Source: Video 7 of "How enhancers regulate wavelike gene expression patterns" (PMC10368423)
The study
The authors search for enhancers of early anterior-posterior patterning genes in Tribolium and follow their activity in fixed and live embryos with a reporter system.

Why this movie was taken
It is a computationally processed live recording of an early (blastoderm) embryo, hbA>MS2-yellow; aTub>MCP-mEmerald. hbA is an enhancer of the gap gene hunchback; it drives a reporter RNA carrying MS2 loops, which bind MCP-mEmerald at the transcription site. Grey: segmented nuclei. Green: detected MS2-mEmerald spots (ongoing transcription). Red: estimated accumulated reporter mRNA per nucleus, from MS2 signal averaged over time (10-frame moving window), so it is not a directly imaged dye. Single panel, posterior to the right, maximum projection. Raw stacks were 41 planes every 3 min for about 6 h at 21 °C, 63x; the part shown is not stated. No clock or scale bar is visible in the supplied frames. The caption says same embryo as Video 4 (a runB embryo), probably an error; Video 8's caption points to Video 1 (hbA).

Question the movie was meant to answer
Where along the anterior-posterior axis is hbA active, how strongly, and does this change with time?

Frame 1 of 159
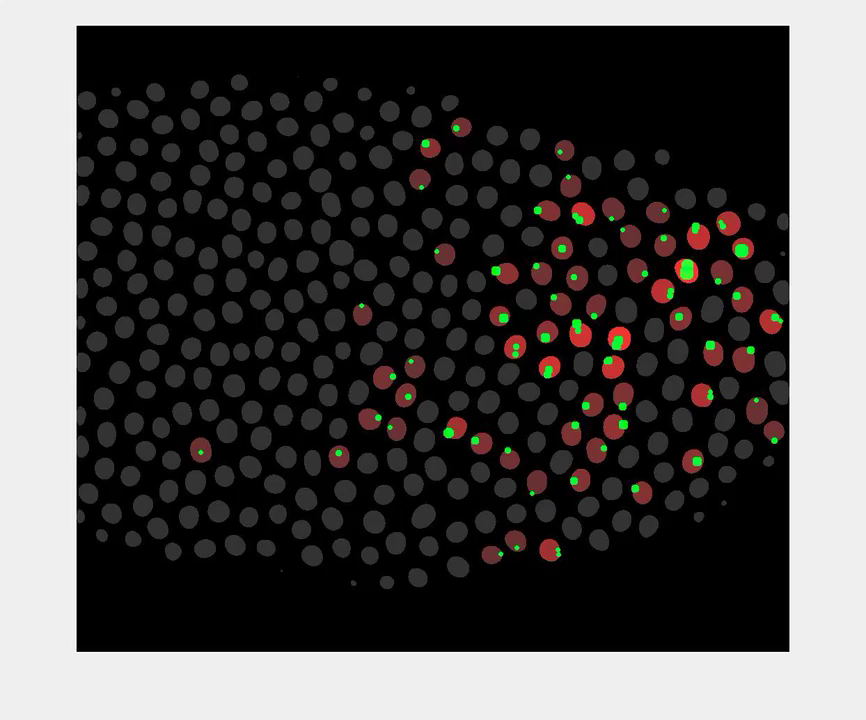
The Tribolium blastoderm is a sheet of nuclei near the egg surface, where position along the head-tail axis is read out as gene activity. In this beetle, gap genes such as hunchback are known from other work to switch on in sequence from the posterior, their domains then shifting anteriorly under graded posterior signals. Enhancers interpret those inputs. Here hbA drives a reporter whose nascent RNA carries MS2 loops; MCP-mEmerald gathers on them, so each spot marks a locus being transcribed now. The per-nucleus mRNA estimate is calculated from that signal, and this early it has little history to average, so it largely mirrors current transcription.

hbA is already active in a broad posterior domain, whereas most anterior nuclei are silent apart from a few isolated, mostly weak ones, so its regulators already distinguish these regions. The domain's anterior edge is ragged, and within it strongly transcribing nuclei sit beside nuclei with no detected spot. Neighbours probably share similar inputs, so this patchiness suggests bursting, although weak transcription may escape detection. Some nuclei carry two adjoining spots, possibly sister chromatids or two reporter copies. Following frames can test whether this domain stays put, strengthens or moves anteriorly.

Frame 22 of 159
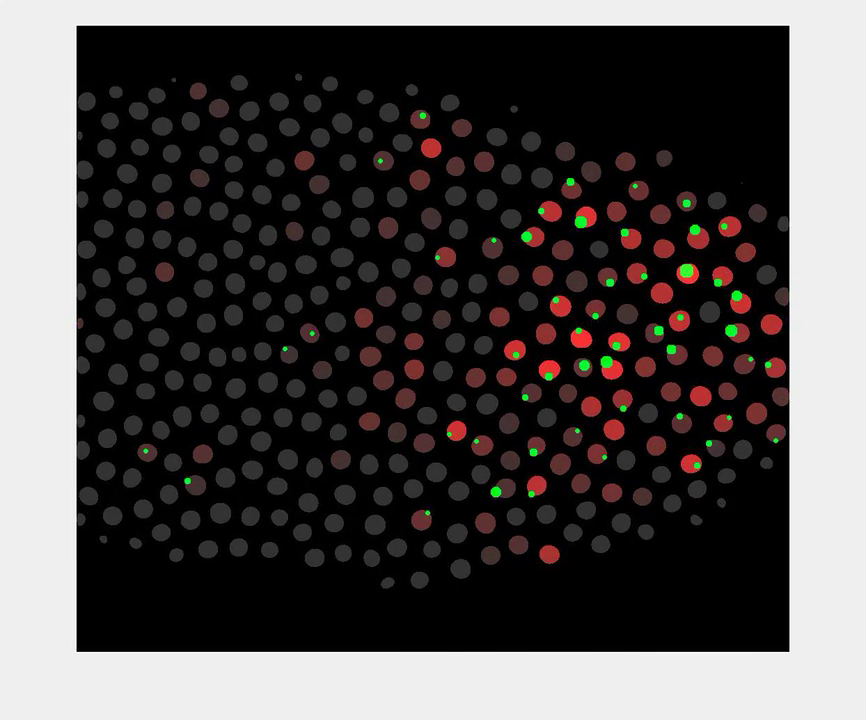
The hbA domain loses reach at its anterior margin while its posterior core keeps firing. About seventy nuclei carry MCP-mEmerald spots at frame 5, but fewer than fifty by frames 18-22. The loss is steepest just ahead of the core, where about a third of nuclei fire until frame 14 and roughly a tenth afterwards; among posterior nuclei 40-60% fire at each time point. Posterior regulators therefore probably set how often hbA fires, and the margin may be losing permissive input, although slightly dimmer nuclei from frame 18 could hide some weak spots.

Within the core, nuclei switch transcription on and off, which supports bursting. Some that had spots at the start now have none but keep a high estimated mRNA, others that were silent have since fired, and one posterior nucleus shows a strong spot every time it is sampled. Because bursts are staggered, averaging fills in the domain. A single burst stays in the average for about ten time points (30 min), so this persistence does not measure mRNA stability. The nuclei neither divide nor rearrange noticeably, and the domain does not move anteriorly.

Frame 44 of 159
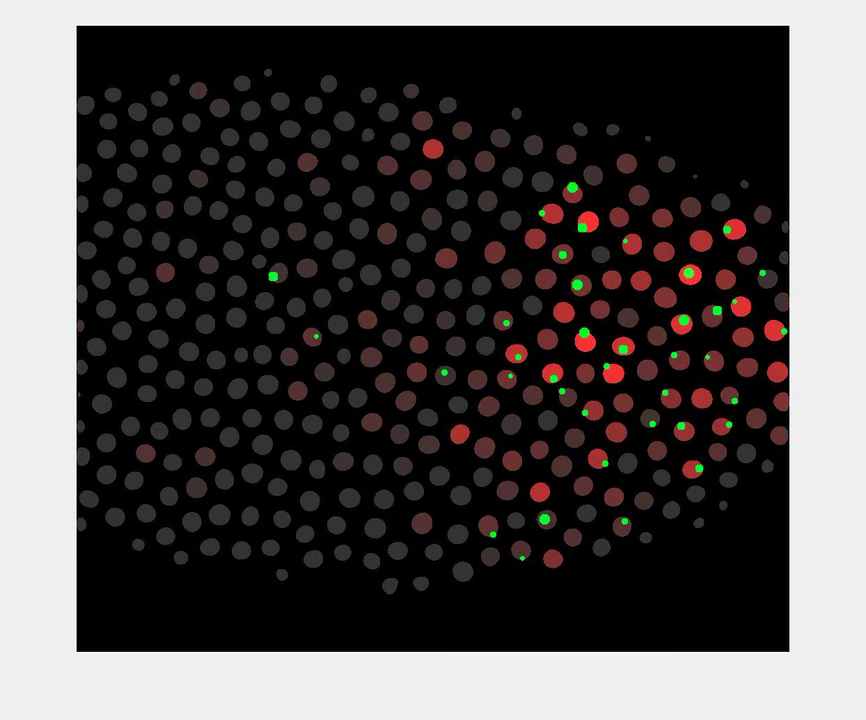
The hbA domain retreats further at its anterior edge, while its core is kept up by nuclei firing at different times rather than by steady transcription in all of them. Just ahead of the core about one nucleus in twenty now fires per time point, against about one in five over the last interval, and the share of posterior nuclei with MCP-mEmerald spots slips from about 43% to a third. Permissive input is therefore probably contracting toward the posterior, or falling everywhere and crossing a threshold first at the margin.

Activity is unevenly shared. A few posterior loci carry a spot each time they are sampled, including the persistent one noted earlier, whose spot is now smaller, so it probably holds fewer nascent RNAs. Other nuclei fire only briefly, and one at the domain's flank that carried no estimated reporter now shows a strong spot. Such lasting differences suggest long active periods in some nuclei, or slightly different inputs.

Far ahead, two neighbouring nuclei fired one after the other, not as an advancing front. Estimated mRNA changes little because it averages the past 30 min, so it lags this loss.

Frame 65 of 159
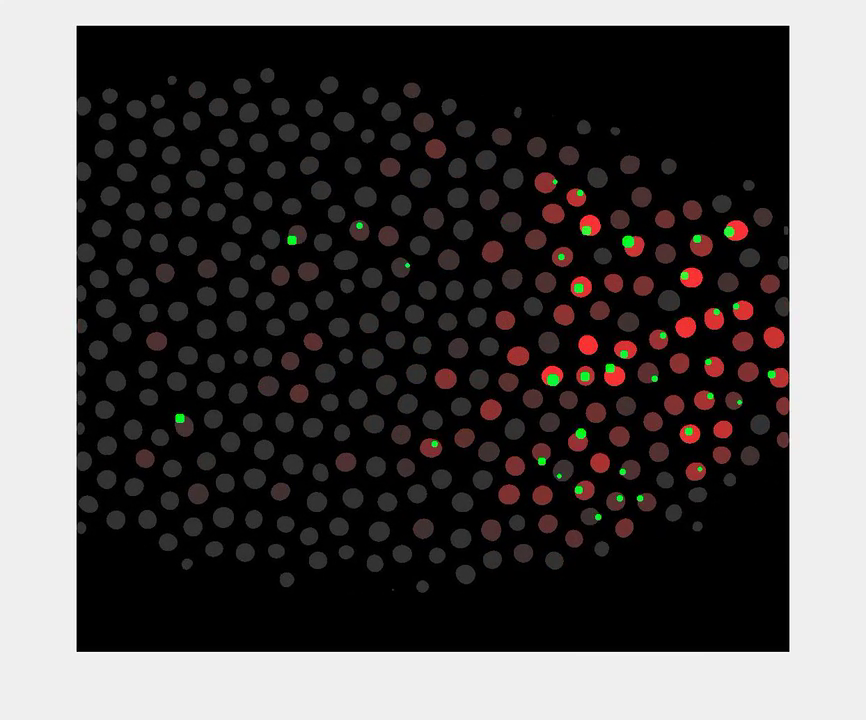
The hbA domain is weakening and still contracting toward the posterior: about 30 nuclei fire by frames 61-65, against 41 at frame 48, and firing at the anterior margin is about half as frequent as in the last interval. The estimated mRNA, weighted across nuclei, now lies about one nuclear spacing farther posterior than at the start, although the nuclei themselves have barely moved.

Individual loci meanwhile complete periods of transcription. In one central nucleus the MCP-mEmerald spot grows, then shrinks over successive samples and is gone by now, as expected if a locus loads many polymerases and then stops initiating while the last transcripts finish. A more posterior nucleus also falls silent; both keep high estimates, which trail transcription. Another core nucleus turns on weakly and strengthens, raising its estimate. A few loci still carry a spot whenever sampled, so active periods differ greatly in length. This gradual rise and fall supports real bursting over detection flicker alone, at least for strong spots.

On the flank, the strong nucleus noted earlier has gone quiet. Far ahead of the domain, scattered nuclei still fire, some strongly, at an unchanged low rate, and form no advancing front.

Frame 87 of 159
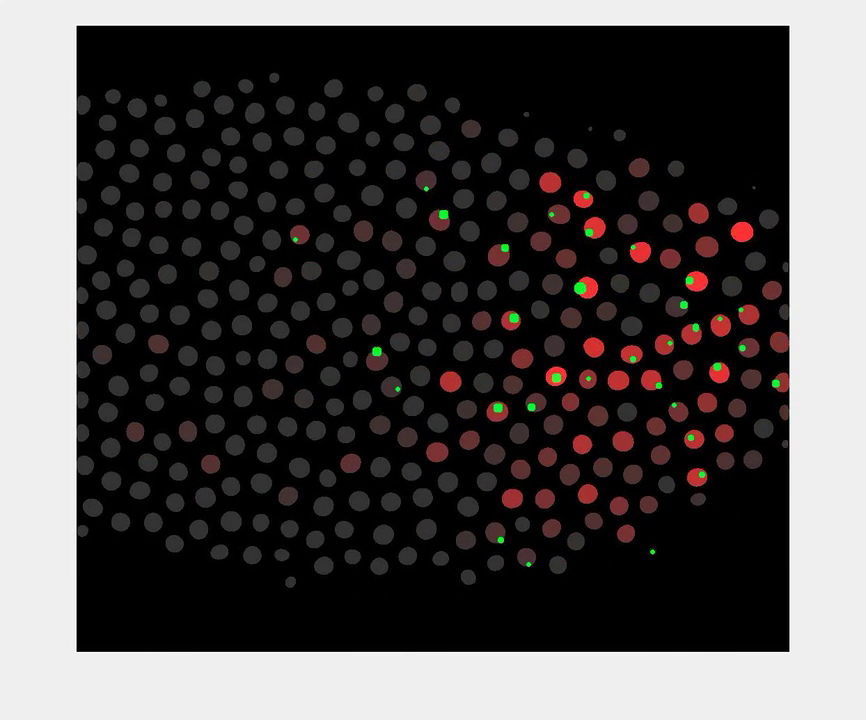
The hbA domain renews itself as loci re-enter transcription after silence. One nucleus in its anterior half let its MCP-mEmerald spot shrink and vanish, then built it back to a strong one. Its central neighbour's spot faded to a weak signal and recovered without being seen to disappear. Repeated firing suggests that promoters cycle between active and inactive states while the regulators stay present. Another central nucleus, nearly reporter-free at the start, brightened then weakened through one long active period, raising its estimated mRNA substantially. Near the posterior end, a locus active in every earlier sample of this interval has just gone silent, though its estimate remains high.

At the domain's anterior margin, more nuclei fire than at the last note, some strongly, while several of the most posterior nuclei show lower estimates. This could be the start of an anterior shift, but bursting may also explain it. One flank has few spots now but was busy shortly before, so its quiet is not yet a trend.

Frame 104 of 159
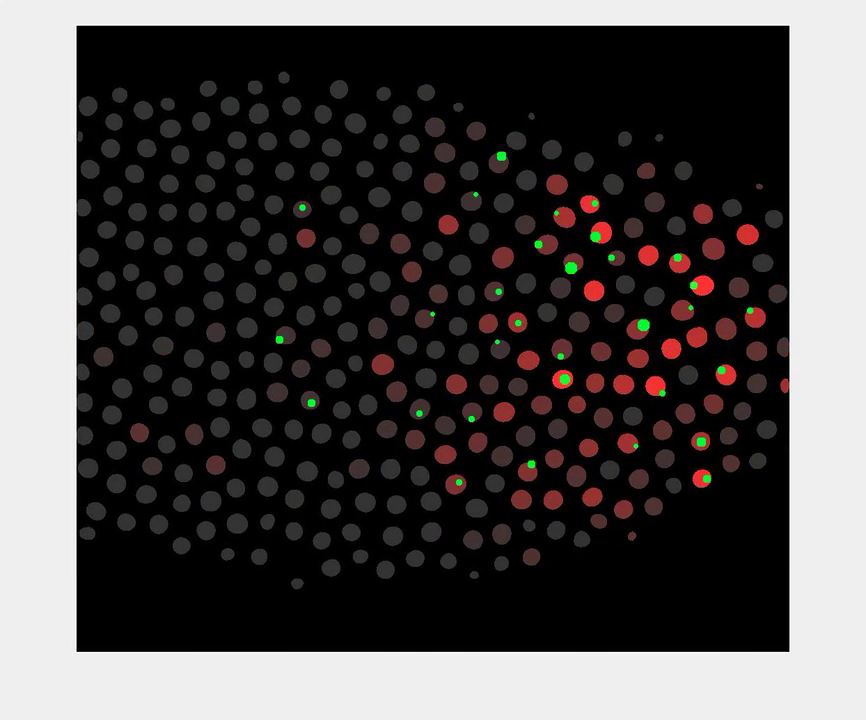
The hbA domain is gaining activity at its anterior margin, which strengthens the hint of a shift in the last note. Many marginal nuclei fire in turn, several along one flank go from almost no estimated reporter to low levels, and one farther forward that fired strongly earlier now has a clearly higher estimate. At the posterior end fewer loci carry MCP-mEmerald spots, and some estimates have dropped, although persistent loci still transcribe. Endogenous hunchback is known to start posteriorly, then clear from there and persist farther forward, a clearance that fails without Krüppel (PMC12869515); this movie may show the onset of such a change, but it reports no repressor. The high-estimate core has hardly moved, partly because its estimate averages the past 30 min, so for now this is a gradual rebalancing through burst frequency.

Within the core, bursts are staggered. Two nuclei build large spots that shrink and vanish, while another falls silent and later fires strongly again. A posterior nucleus with no detectable reporter at the start brightens through sustained firing, so it was competent while silent. Isolated anterior nuclei still fire without forming a front.

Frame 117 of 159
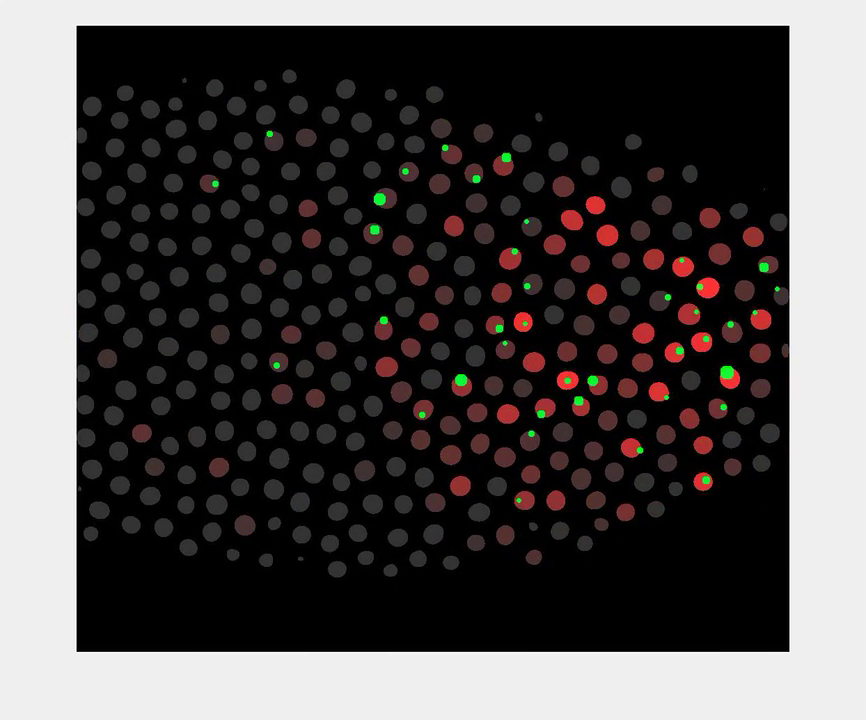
The hbA domain extends its activity forward along one flank, where neighbouring anterior-margin nuclei now transcribe together instead of in isolation. A few carried weak MCP-mEmerald spots early in the interval; more joined, one strengthened and another gained a large spot beside it, while estimates there remain low, as expected for recent firing. This favours a real change in regulatory input, perhaps the permissive zone spreading anteriorly, though a chance overlap of bursts remains possible.

The posterior recovers only partly: firing nuclei rise from 9 to 14 of about fifty, one silent nucleus resumes and another builds its largest spot here, but that is still only a little over half the share that fired at the start. The domain is therefore spreading forward while its posterior weakens. Between these regions, a patch of strongly expressing nuclei stops firing one after another, yet keeps high estimates; this could be coincident pauses or the start of local repression.

In the core, one locus completes a rise and near-complete fall, lifting its estimate markedly.

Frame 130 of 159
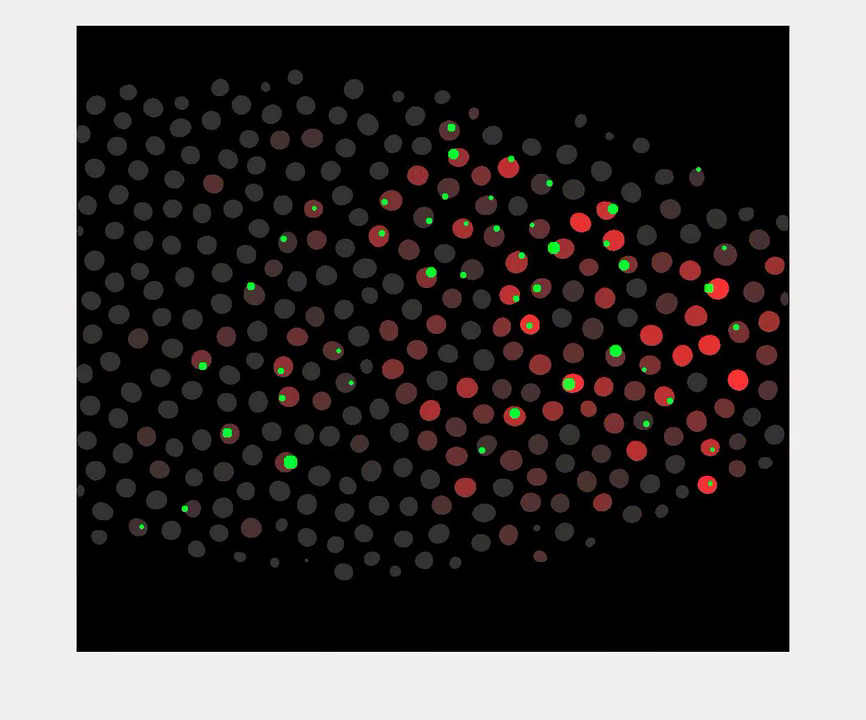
The hbA domain is spreading anteriorly: nuclei well ahead of the core now transcribe as a loose group. Firing there builds stepwise, from a few MCP-mEmerald spots to about a dozen; most are small, but one locus strengthens over successive samples into a large spot. Because these nuclei switch on over the same period, chance bursting is less likely, and the permissive zone has probably moved forward, raising burst frequency. The earlier notes' view that anterior firing is merely isolated no longer holds, though this is a patchy spread rather than a sharp front.

The active flank also fills in, with more loci firing and modestly higher estimates. Next to it, the high-estimate patch that had paused transcribes again, so its silence was probably pausing, not lasting repression.

At the posterior, several strong expressers fall silent, one after its large spot shrinks away, yet others still fire. High posterior estimates therefore lag a current balance that is tilting anteriorly, without the posterior having shut off.

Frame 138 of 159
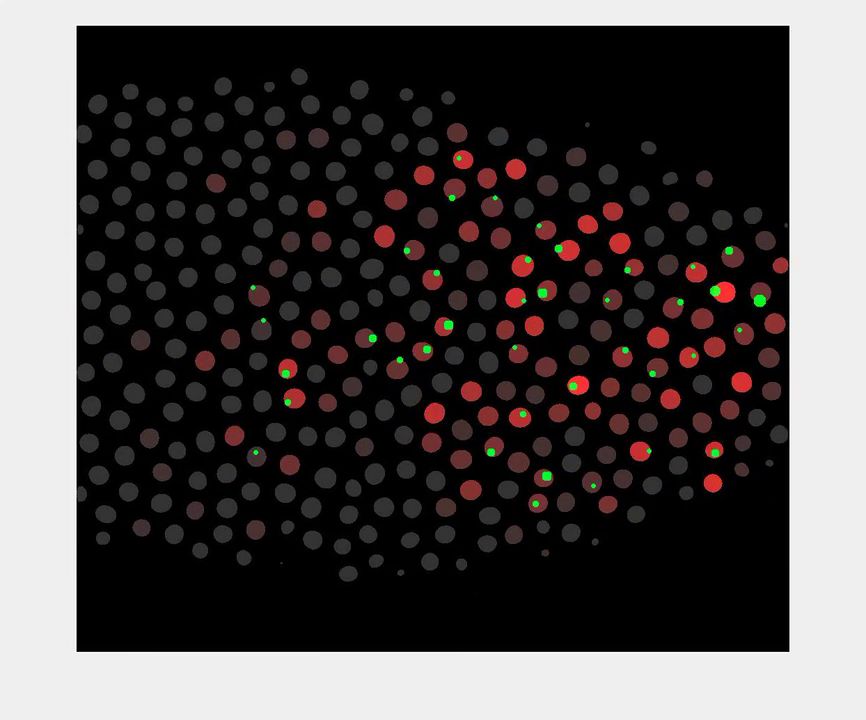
The anterior nuclei do not sustain the broad firing seen in the last note: about a dozen MCP-mEmerald spots well ahead of the core fall to about five, and the large one vanishes early in the interval. Two adjacent nuclei keep transcribing and their estimates rise, while other estimates persist without spots. Between them and the core, a small cluster fires at the domain's anterior margin. hbA has therefore become usable farther forward, but bursts there remain intermittent.

The previously active flank also quiets, with fewer and mostly smaller spots, while several loci on the opposite flank switch on. One core locus completes a short pulse, its spot swelling and then shrinking as its estimate climbs.

Posterior nuclei fire again after a lull, from 5 to 10 of the 46 in view, including one near the end that gains a large spot. Even so, only about a fifth of them fire, against about half at the start, and the average firing nucleus is still well anterior to where it was then. The anterior tilt therefore persists beneath regional fluctuations, which shared input changes or coincident bursts could explain.

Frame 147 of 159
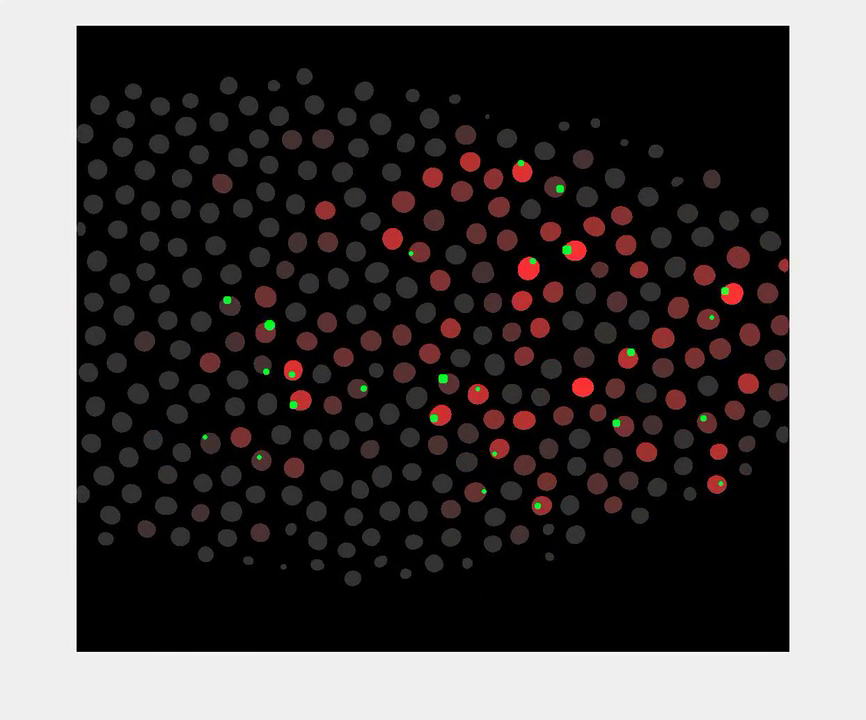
HbA is firing less across its posterior domain while transcription ahead of the domain continues, so the balance tilts further anteriorly. From the domain margin to the posterior end, MCP-mEmerald spots fall from about 34 to 18. The large spot near the posterior end disappears, so the revival in the last note was brief; only 4 of 45 posterior nuclei now fire, and a band between the core and the posterior end is entirely silent. Farther forward, the count holds near five and then reaches about seven: the adjacent pair keeps transcribing, one neighbour builds a large spot over successive samples, and a nucleus ahead of it starts firing. Recurrence in the same group favours a lasting gain of permissive input there, although the numbers are small.

Within the core, one locus swells and shrinks while a bright neighbour goes silent with a high estimate. Another, almost reporter-free before, turns on weakly and strengthens, so the core is still competent. Repression by the next gap genes, which is known to clear endogenous hunchback from the posterior (PMC12869515), could explain the decline, but a shared lull or missed weak spots could too. High estimates there lag this drop.

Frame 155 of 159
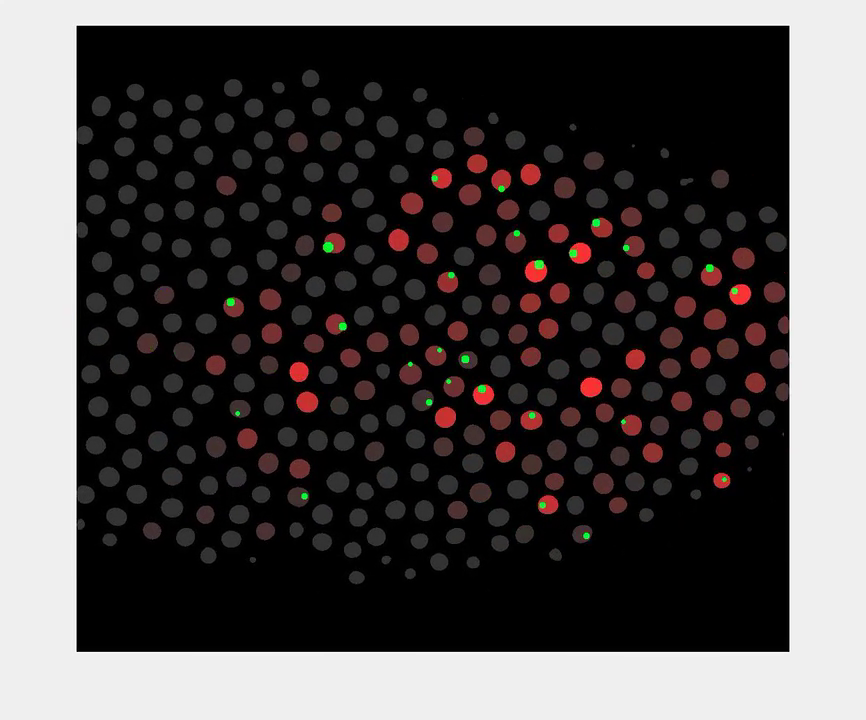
The hbA domain keeps firing in its anterior half while its posterior stays largely shut down. From the margin to the posterior end, MCP-mEmerald spots edge up from about 18 to 21, but the new firing lies mainly in the core's anterior half. There, a group of mostly low-estimate nuclei turns on, one of them restarting after a strong spot disappeared, while several loci on one flank switch on and strengthen. So only the anterior part of the last decline looks like a lull. At the far posterior two loci fall silent, the band ahead of it stays silent, and only 3-5 of about forty posterior nuclei fire.

Ahead of the domain, firing passes between nuclei. The earlier large spot vanishes and the adjacent pair goes quiet, keeping high estimates. Three nuclei farther toward the head fire only briefly, whereas one nearer the flank builds a large spot and a higher estimate. Permissive input therefore probably extends forward but supports intermittent bursts. Overall, firing has moved forward by three to four nuclear spacings among the nuclei since frame 1, as a gradual loss behind and gain ahead rather than a sharp wave.

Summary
In the Tribolium blastoderm, regulators acting on the hbA enhancer appear to set how often each nucleus transcribes, and staggered bursts build up an expression domain. MCP-mEmerald spots mark current transcription; the calculated mRNA estimate averages about the last 30 min and so trails it. The 159 frames hold 37 distinct time points, each repeated four or five times, so at 3 min each they cover about 108 min.

At frames 1-14, hbA fires in a broad posterior domain, with a third of nuclei active just ahead of the core. By frame 65 that margin has nearly fallen silent and the domain has contracted posteriorly. Its margin revives from frames 70-104, and by 117-130 nuclei farther forward fire in numbers, while posterior nuclei drop out. Anterior firing then continues intermittently to 155. No nuclear division is evident, and most nuclei drift posteriorly by just over one nuclear spacing, so tissue movement does not explain the advance.

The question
Where: hbA acts mainly in the posterior at first, then toward the middle of the visible embryo (130-155). How strongly: activity falls overall, from 55-72 firing nuclei at frames 1-5 to about 25 at the end. The displayed estimate hides this, because its brightness is rescaled over time; the unscaled profile of Video 8 falls by about 60%. Change: the domain first contracts, then its anterior front advances about four nuclear rows between frames 70 and 138, while posterior firing drops from about half of nuclei to a tenth. Of 37 early-active posterior nuclei followed throughout, 22 show no spot in the last six time points. This matches endogenous hunchback, which starts posteriorly, then clears from there and persists farther forward (PMC12869515). The shift is gradual, not a sharp wave. The nuclei overlay those of Video 1, so this is the hbA embryo. One embryo, nuclei leaving the field posteriorly, and dimming of nuclear MCP-mEmerald by a third, which may hide weak spots, limit the answer; dimming cannot explain the anterior gain.

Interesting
1. Neighbouring loci differ greatly in active duration: one posterior nucleus fires at almost every time point, others only briefly. This could reflect slow promoter states or local differences in regulators. I am confident of the difference, not its cause. Labelling two alleles separately with MS2 and PP7 would distinguish them: independent alleles favour promoter states, correlated ones shared inputs.

2. Isolated nuclei far ahead of the domain fire from frame 1, sometimes strongly. hbA may be weakly permissive there, or the reporter's promoter may be leaky. The firing is clear (frames 1, 65, 104); its meaning is uncertain. An enhancerless MS2 reporter and single-molecule FISH for endogenous hunchback would test this.

3. Nearby nuclei sometimes seem to start together, yet adjacent nuclei are no more alike in timing than shuffled nuclei at the same head-tail position. Each nucleus therefore probably bursts independently at a rate set by its axial position, although a few shared episodes could escape this test. Live imaging of Krüppel alongside hbA would test whether repression switches posterior nuclei off.

